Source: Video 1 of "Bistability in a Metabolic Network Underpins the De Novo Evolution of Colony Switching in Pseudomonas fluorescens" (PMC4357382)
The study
The authors examine the molecular basis of switching between two colony types in 1B4, a strain of P. fluorescens SBW25 evolved in the laboratory. Its populations contain both capsulated (Cap+) and non-capsulated (Cap-) cells. 1B4 carries a point mutation in carB, a gene of central metabolism.

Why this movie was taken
To watch capsule expression directly in living cells. Strain 1B4-CAP-GFP carries gfpmut3 fused to the region upstream of pflu3655, a probable regulator of capsule polymer genes; GFP fluorescence reports the Cap+ state. One Cap- founder cell was placed on a 1% agarose pad with King's Medium B and filmed with a 100x objective. Two panels, unlabelled: judging by appearance, left is GFP fluorescence and right is phase contrast of the same field. The caption says images every 5 min over 12 h 30 min; the file has only 50 frames, so the interval between frames is uncertain (about 15 min if the full period is covered). No printed clock or scale bar.

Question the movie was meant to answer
As a single cell grows into a microcolony, does capsule reporter signal change among its descendants, and if so when, where and in which cells?

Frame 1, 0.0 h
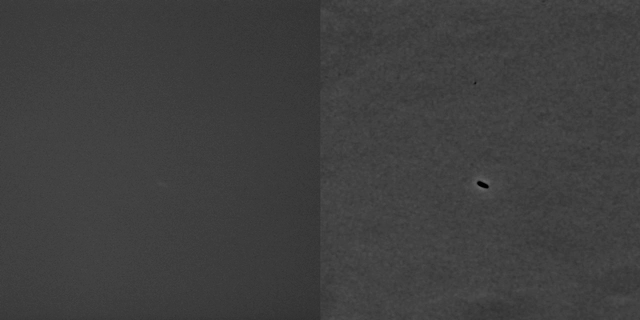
A single rod of *P. fluorescens* 1B4 sits alone on nutrient agar, so every cell that appears in the coming colony should be its descendant. The cell can take either of two states, making an extracellular polysaccharide capsule (Cap+) or not (Cap-). Its carB mutation affects the large subunit of carbamoyl phosphate synthetase, which supplies carbamoyl phosphate for pyrimidine and arginine synthesis, so the strain links a central metabolic step to a surface trait. The reporter places gfpmut3 under the control region upstream of pflu3655 and so reads out expression associated with the capsule, not the polymer itself. GFPmut3 is generally stable and is diluted mainly by growth and division, so a dividing cell brightens only if it makes GFP faster than it dilutes it. The experiment asks whether one Cap- genotype produces Cap+ descendants, and whether they arise singly, by lineage or all together.

The founder is now in the reporter-low state: its GFP signal barely clears the background even after brightening, consistent with Cap-. That trace could be basal promoter activity, leftover GFP or autofluorescence, since this species can make fluorescent pyoverdine. The rod is short with no clear constriction, so division does not look imminent. The bright rim around it is a phase-contrast halo, not evidence of capsule.

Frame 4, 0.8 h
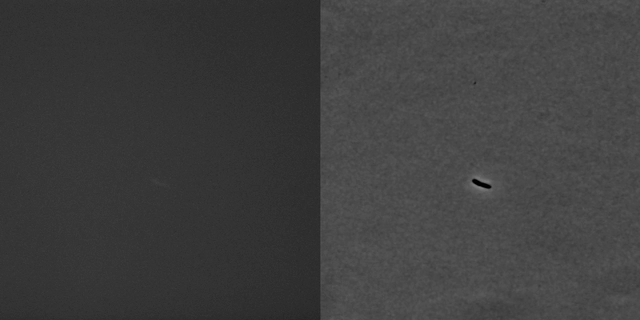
The founder has begun growing on the pad: it lengthens to about 1.6 times its starting length while keeping about the same width, and has not yet divided. Each step is larger than the last, even relative to cell length, so the cell is probably leaving a lag after transfer to fresh medium and rebuilding its ribosomes and biosynthesis. In other rods, such growth comes from peptidoglycan inserted along the side wall under MreB guidance, and probably does here. The carB mutation clearly does not prevent growth on this rich medium, whose peptone probably supplies some arginine.

The rod now bends slightly near its middle, which could mark an early division site, but no clear constriction is visible. The capsule reporter stays barely above background along the longer cell, so the founder still reads as Cap-. The whole-field background fell after the first frame, so small changes in GFP cannot be judged.

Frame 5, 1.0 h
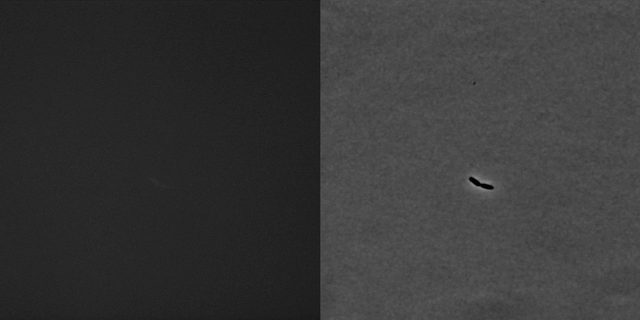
The founder is dividing. A sharp waist now pinches the rod near its middle, separating two halves of similar length, each close to the founder's starting size. The cell lengthened by roughly another quarter before this, so it has about doubled since the start and its growth and division are now coupled. The waist lies where the rod was bending, which supports that bend as an early division site. In other rod-shaped bacteria, an FtsZ ring directs septal wall synthesis while the Tol-Pal system draws in the outer membrane, and probably does so here. The halves still touch at an angle, so phase contrast cannot show whether their cytoplasms have separated.

Both halves remain barely above background for the capsule reporter, so the first two descendants begin reporter-low. Division shares out existing GFP without lowering its concentration. Any slight difference between the halves is too close to noise to indicate a switch, and the background has dropped again.

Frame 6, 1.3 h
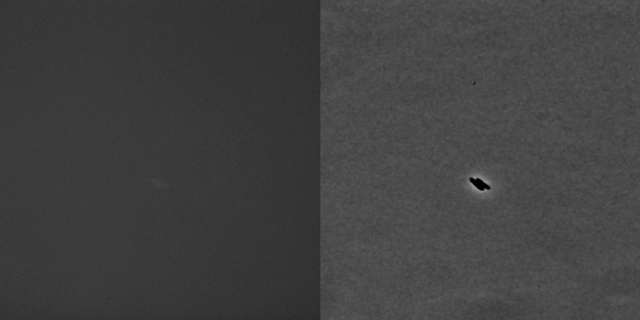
The founder's division is now complete, and the two sisters have slid past each other. At the last frame they met end to end at a waist; now they lie side by side, staggered and overlapping along much of their length. Rods still joined pole to pole could not shift this way, so the septum has closed and the envelopes have largely come apart, which settles the earlier doubt about separate cytoplasms.

The sliding took no more than one frame interval, while each cell grew only a little, so elongation alone does not explain it. In other rods on agar, growing sisters push on their new poles, buckle at the joint and slip sideways; the existing bend would favour this here. Capillary or adhesive attraction probably then holds them together, and this packing starts the microcolony.

Both sisters remain reporter-low. Their faint GFP merges into one broader patch because they lie together, and the whole background has risen, so neither shows a switch toward Cap+.

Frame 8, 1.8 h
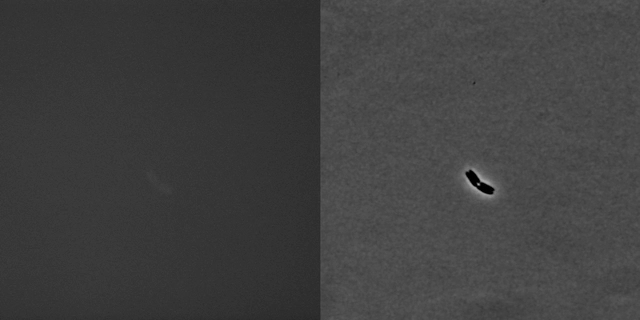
Both sisters are now dividing together, taking the microcolony from two cells toward four. They first lengthened side by side with less stagger, then the pair folded at mid-length, where paired waists now leave a small bright opening. Each arm of the fold is two cells wide and ends in a notch between two poles, so this is two dividing rods rather than two sisters slid back end to end. Phase contrast cannot show whether the new septa have closed.

The near-synchrony fits sisters born together at similar size, with similar growth rates. About 0.8 h, on the uncertain time scale, separates this constriction from the founder's, a little less than the founder needed from the start, which modestly supports an early lag. Growth against adhesion to the agar probably bends the pair at its weakening division sites.

The reporter patch lengthens and bends with the cells but stays barely above background, so all descendants still read as Cap-.

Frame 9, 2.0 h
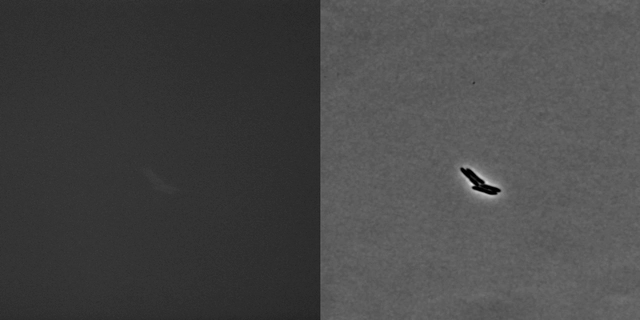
Both sisters have now finished dividing, so the microcolony holds four separate rods. At the fold, the outer rod of one arm has slid its new pole past the end of the other arm. Poles still joined by a septum could not shift like this, which answers the earlier doubt for that division; the second looks complete too, since its daughters' ends are now distinct. As after the founder's division, the daughters probably push on their new poles and slip once the joint gives way.

Because two parallel cells divided, the rods lying side by side in each arm are probably cousins, with sisters facing each other across the fold. Neighbours are therefore not always closest kin, which matters for judging whether any later switch follows lineage.

The cells lengthened by roughly a quarter to a third, so division did not pause growth. The reporter remains barely above background along both arms, so all four still read as Cap-.

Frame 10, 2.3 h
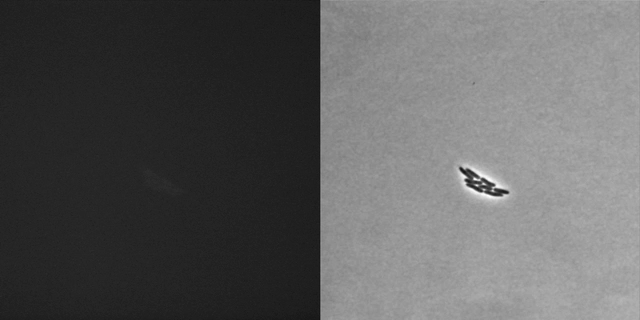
All four rods have divided, so the microcolony now holds about eight cells, the third near-synchronous doubling (1 to 2 to 4 to 8). The new rods are clearly shorter than their parents and some pole-to-pole gaps are sharp, though phase contrast cannot confirm that every septum has closed. Summed cell length rose by at least about a third, so growth continued through division. Division came sooner after the last round than before; growth may still be accelerating after the lag, but uneven frame spacing could also explain this.

The two-armed fold has become a compact, roughly parallel raft, three to four cells wide at its middle. Daughters probably pushed on their new poles and slipped sideways into the bend, while attraction kept the group together. This reshuffling now makes kinship hard to infer from position.

The reporter patch broadens with the raft but stays barely above a darker background, and no cell stands out. Three divisions have therefore produced no detectable Cap+ descendant.

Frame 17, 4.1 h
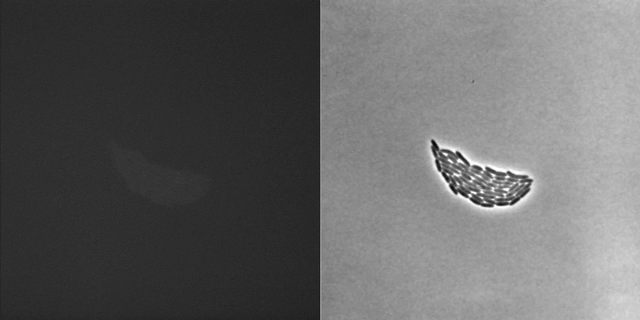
The microcolony keeps growing as a single layer, going from eight cells to roughly 60-70, about three rounds of division. Its area expands only about fourfold, so divisions outpace growth and edge rods end up about a quarter shorter than the eight were. Expansion is also not steady: the footprint doubles in roughly 0.6-0.7 h until about 3.1 h, then in about 1.1 h, on the uncertain time scale. The quick third division therefore fits a genuinely fast phase after the lag. Slower growth with smaller cells is what bacteria usually do when nutrients or oxygen become less available, though neither is measured here. Long and short rods now sit side by side, so division synchrony is fading, as small differences in growth and size at division accumulate.

Growing rods push neighbours along their long axes and align with them, while drag on the agar probably limits rearrangement. The raft thus bends into a crescent, with cells following its curve and one rod projecting from a tip.

The reporter stays faint and nearly uniform, with no cell clearly standing out, so no Cap+ descendant is detectable. About six doublings would have diluted the founder's GFP roughly 60-fold, so the persistent trace is probably basal expression or autofluorescence rather than leftover GFP.

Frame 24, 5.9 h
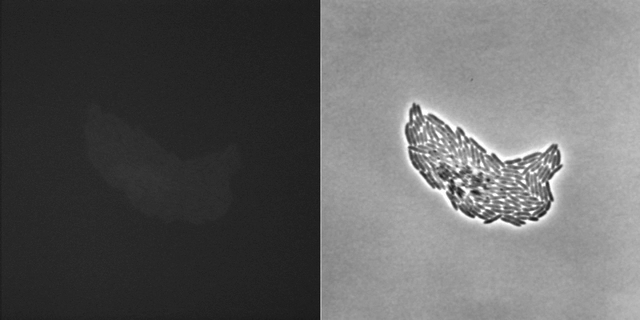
The microcolony is beginning to leave the single-layer state. Its footprint grows nearly threefold, to about two hundred cells, and crowded interior rods start to overlap or tilt out of the plane. A dark spot appears just inside the convex edge at about 5.1 h, a second focus follows deeper in by 5.6 h, and the two join into a patch. Lysed cells would probably look pale, so stacking is the better reading. In *E. coli* microcolonies under agarose, mechanical forces help drive the move from flat growth to invasion of the agarose (PMC4208374); elongation against neighbours and surface drag probably does the same here. Near one tip the rods have also turned across the crescent's long axis, consistent with in-plane buckling.

Footprint growth slows further, to a doubling time of about 1.1-1.3 h. It was already about 1.1-1.2 h between 4.1 and 4.8 h, while the colony was still a single layer, so hidden cells cannot explain the start of the slowing. Rods there are probably growing more slowly, although uneven frame timing cannot be excluded.

The reporter remains faint. Any slight excess over the patch is explicable by stacked cells, so no Cap+ descendant is detectable.

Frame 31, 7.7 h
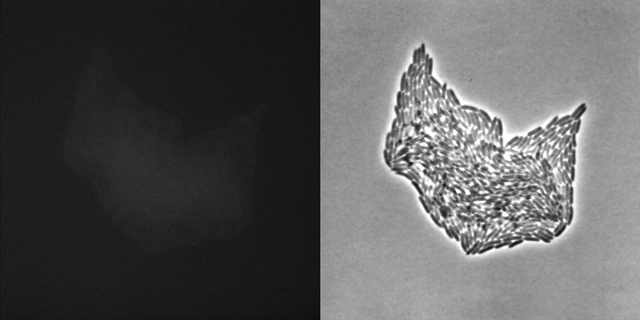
The microcolony is now growing upward as well as outward, with a second layer extending from the small patch at 5.9 h to cover most of the interior. Overlapping rods spread along the crescent by 6.4 h and fill its body by 7.1 h, leaving mainly the arms and a thin rim as single layers. This orderly spread supports stacking over lysis. The upper layer probably gains cells both by its own division and by more rods being squeezed out of the base.

The footprint about doubles in 1.8 h, slower again than the 1.1-1.3 h doubling of the previous interval. Hidden cells now explain part of this, so it cannot show how much individual growth has slowed. Edge rods still push outward: both arms lengthen into points with cells aligned along them, while rods on the convex margin lie mostly along the edge.

The reporter glow over the stacked interior is now about two to three and a half times that in the arms, whereas the single-layer rim stays as faint as at 4.1 h. That pattern fits added cell depth and out-of-focus light better than rising expression in every cell. No single cell or lineage stands out, so there is still no detectable Cap+ descendant.

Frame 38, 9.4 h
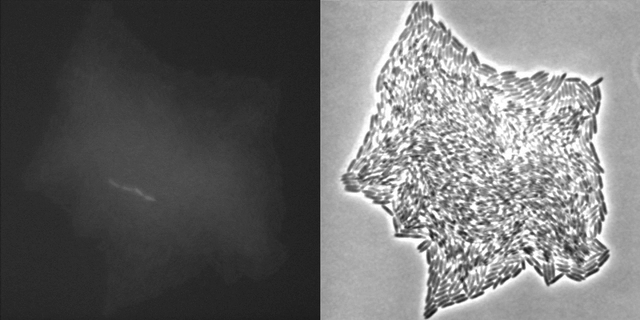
The microcolony has produced its first detectable Cap+ descendants. By 8.7 h a thin streak, about two rods long, rises above the diffuse glow in the stacked interior. By 9.4 h it is nearly twice as bright and nearly twice as long, about four rods end to end. GFP synthesis must therefore outpace dilution by growth, which argues against leftover GFP, cell stacking or a dead autofluorescent cell. This lengthening is faster than the colony footprint grows, which now doubles in about 1.6-1.7 h, so some of it is probably dim relatives crossing the detection limit rather than new divisions. A single switched cell or sister pair is the simplest source, although recruitment of neighbouring cells cannot be excluded.

Surrounding cells stay reporter-low, so the switch looks local to a few cells rather than a colony-wide response. It probably began earlier, since GFP must mature and accumulate. In the model proposed from later work on this strain, pyrimidine shortage caused by the carB mutation raises ribosome content; ribosomes then compete with the repressors RsmA/RsmE for *pflu3655-pflu3657* mRNA, and the regulators it encodes activate their own transcription (PMC6519391). Such positive feedback could tip single cells into capsule expression, but the movie cannot test this.

The footprint meanwhile about doubles, as outward-pushing rods form new pointed lobes and stacking spreads into the arms.

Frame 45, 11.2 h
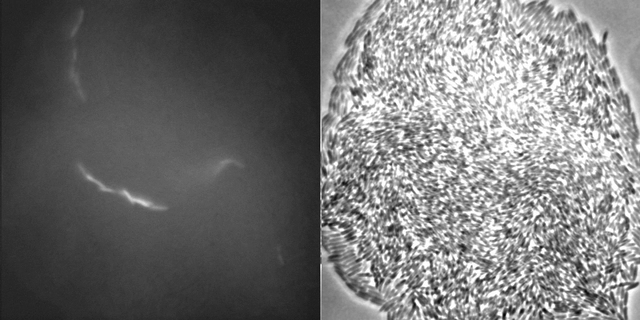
More descendants are becoming Cap+, in separate places. A blurred reporter signal rises elsewhere in the interior by about 9.7-9.9 h, a faint streak appears in one arm by 9.9 h, and a short dim one shows near the opposite margin by 10.5 h. Another faint streak lies near the edge of a side lobe at 10.7-11.0 h, before growth carries it out of view. These sites lie many cells apart with reporter-low cells between, so separate switches are likelier than spread from the first group. Their similar timing may mean that crowding or nutrient change raises the chance of switching, though most cells stay low.

The first streak becomes about three times brighter over its surroundings, doubles in length and thickens near its kink, where daughters have probably slipped side by side. This strengthens the case for inheritance. Its doubling in 1.8 h is close to the latest pace of the colony footprint, so these cells show no obvious growth penalty. The arm's streak is already several rods long when it becomes clear, so an ancestor may have committed before GFP was detectable. The interior streak is blurred, probably because it lies at another depth.

Reporter-low cells meanwhile fill the notches between lobes, rounding the colony as it outgrows the field. The diffuse glow rises in the deep interior while the thin rim stays faint until about 10.2 h, as thicker stacking and out-of-focus light would predict.

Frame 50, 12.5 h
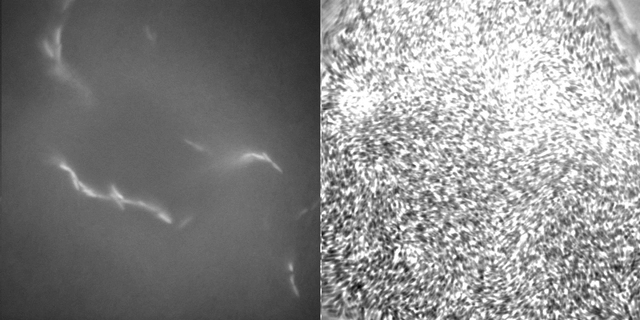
The population is splitting further into a Cap+ minority and a reporter-low majority. The groups in the arm, the interior and near the margin brighten, and the marginal one resolves into a short chain. The first group no longer does: its peak over its surroundings levels off from about 11.2 h, as expected if GFP synthesis and dilution have come into balance, although a change of focus could contribute. Three faint streaks also appear: one near the interior group by 12.0 h, then one toward the margin and another isolated among low cells by 12.2 h. The isolated streak is best explained by an independent switch, while the others could be relatives coming into focus.

The first group lengthens by about a third in 1.3 h. At its own earlier pace of one doubling in 1.8 h it would have grown by about two thirds, so its rods may have slowed moderately, although those slipping sideways at the kink or out of focus hide some growth. A dim end cell separates by 11.7 h and stays dim; depth, weaker expression or reversion could explain it.

Colony growth carries the groups outward and fills the field. Cap+ thus becomes visible late, locally and in few cells, and persists within the groups for the hours filmed. That persistence may depend on conditions: in the companion movie (S2 Video), a Cap+ founder on a fresh pad dilutes its reporter to a low, fairly uniform level within 4 h.

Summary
One reporter-low founder (Cap-) of *P. fluorescens* 1B4 gave rise to a mixed colony. On the uncertain time scale, it grew, pinched at about 1.0 h, and separated by 1.3 h into sisters that slid side by side. Near-synchronous divisions gave eight cells by 2.3 h and roughly 60-70 by 4.1 h as synchrony faded. The footprint doubled in about 0.6-0.7 h until about 3.1 h, then more slowly, at just over 1 h, before any stacking. Crowded rods probably pushed one another out of the plane: stacking began at about 5.1 h and covered most of the interior by 7.7 h.

Through this time no descendant visibly raised the capsule reporter. A first streak appeared by 8.7 h and then lengthened and brightened, so its cells made GFP faster than growth diluted it. Separate groups followed from about 9.7 h, at least five sites had shown signal by 11.0 h, and by 12.5 h several bright chains lay among a reporter-low majority. Local onset followed by persistence fits a rare switch passed down lineages. In the model proposed for this strain, the carB defect raises ribosome content through pyrimidine shortage, and ribosomes compete with RsmA/RsmE for the mRNA of self-activating capsule regulators (PMC6519391). This movie does not test that.

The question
Yes: reporter signal changes among descendants of one Cap- cell. The movie answers this clearly, but answers when, where and in which cells only partly. Frames from 0.0 to 8.4 h show only faint signal with no group standing out, stronger over stacked cells; those from 8.7 to 9.4 h show the first local rise; and those from 9.7 to 12.5 h show further separated groups. Detectable expression is therefore late, local and limited to a minority, in the interior, an arm and near margins.

Stacking hides the ancestors, so the switching cell, its exact time and the number of independent switches remain unknown. GFP maturation delays detection, and no reversion is established. The reporter does not show capsule polymer itself.

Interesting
First, Cap+ cells form long, narrow chains, whereas the founder's daughters slipped side by side. Capsule might alter adhesion or sliding, but crowding could equally align any lineage. Confidence is low. Sparse, constitutively labelled Cap- lineages in equally dense colonies, and capsule-polymer mutants carrying the reporter, would separate these explanations.

Second, several groups become visible within about four hours, after growth has slowed and cells have stacked. Crowding, nutrient depletion or slower growth could raise switching probability, but a constant rare rate would also give late events, because more cells are then available. The companion movie favours some role for conditions: a Cap+ founder on a fresh pad loses its bright signal over 4 h, while its total GFP stays roughly level at first, as dilution with little new synthesis would predict. So reporter expression may fall in fresh growth and be sustained only later. The timing is clear, the cause uncertain. Tracking switches per division in microfluidic monolayers at controlled density, with or without added uracil, could distinguish these.

Third, the first chain doubled in length from 9.4 to 11.2 h, near the colony's footprint pace of 7.7 to 9.4 h, then lengthened only about a third by 12.5 h. The first comparison gives no sign that Cap+ cells grow slower than neighbours; the later slowing could be a Cap+ cost, colony-wide slowing or hidden cells. Confidence is low. Single-cell growth rates before and after switching, compared with Cap- neighbours, would test the order.

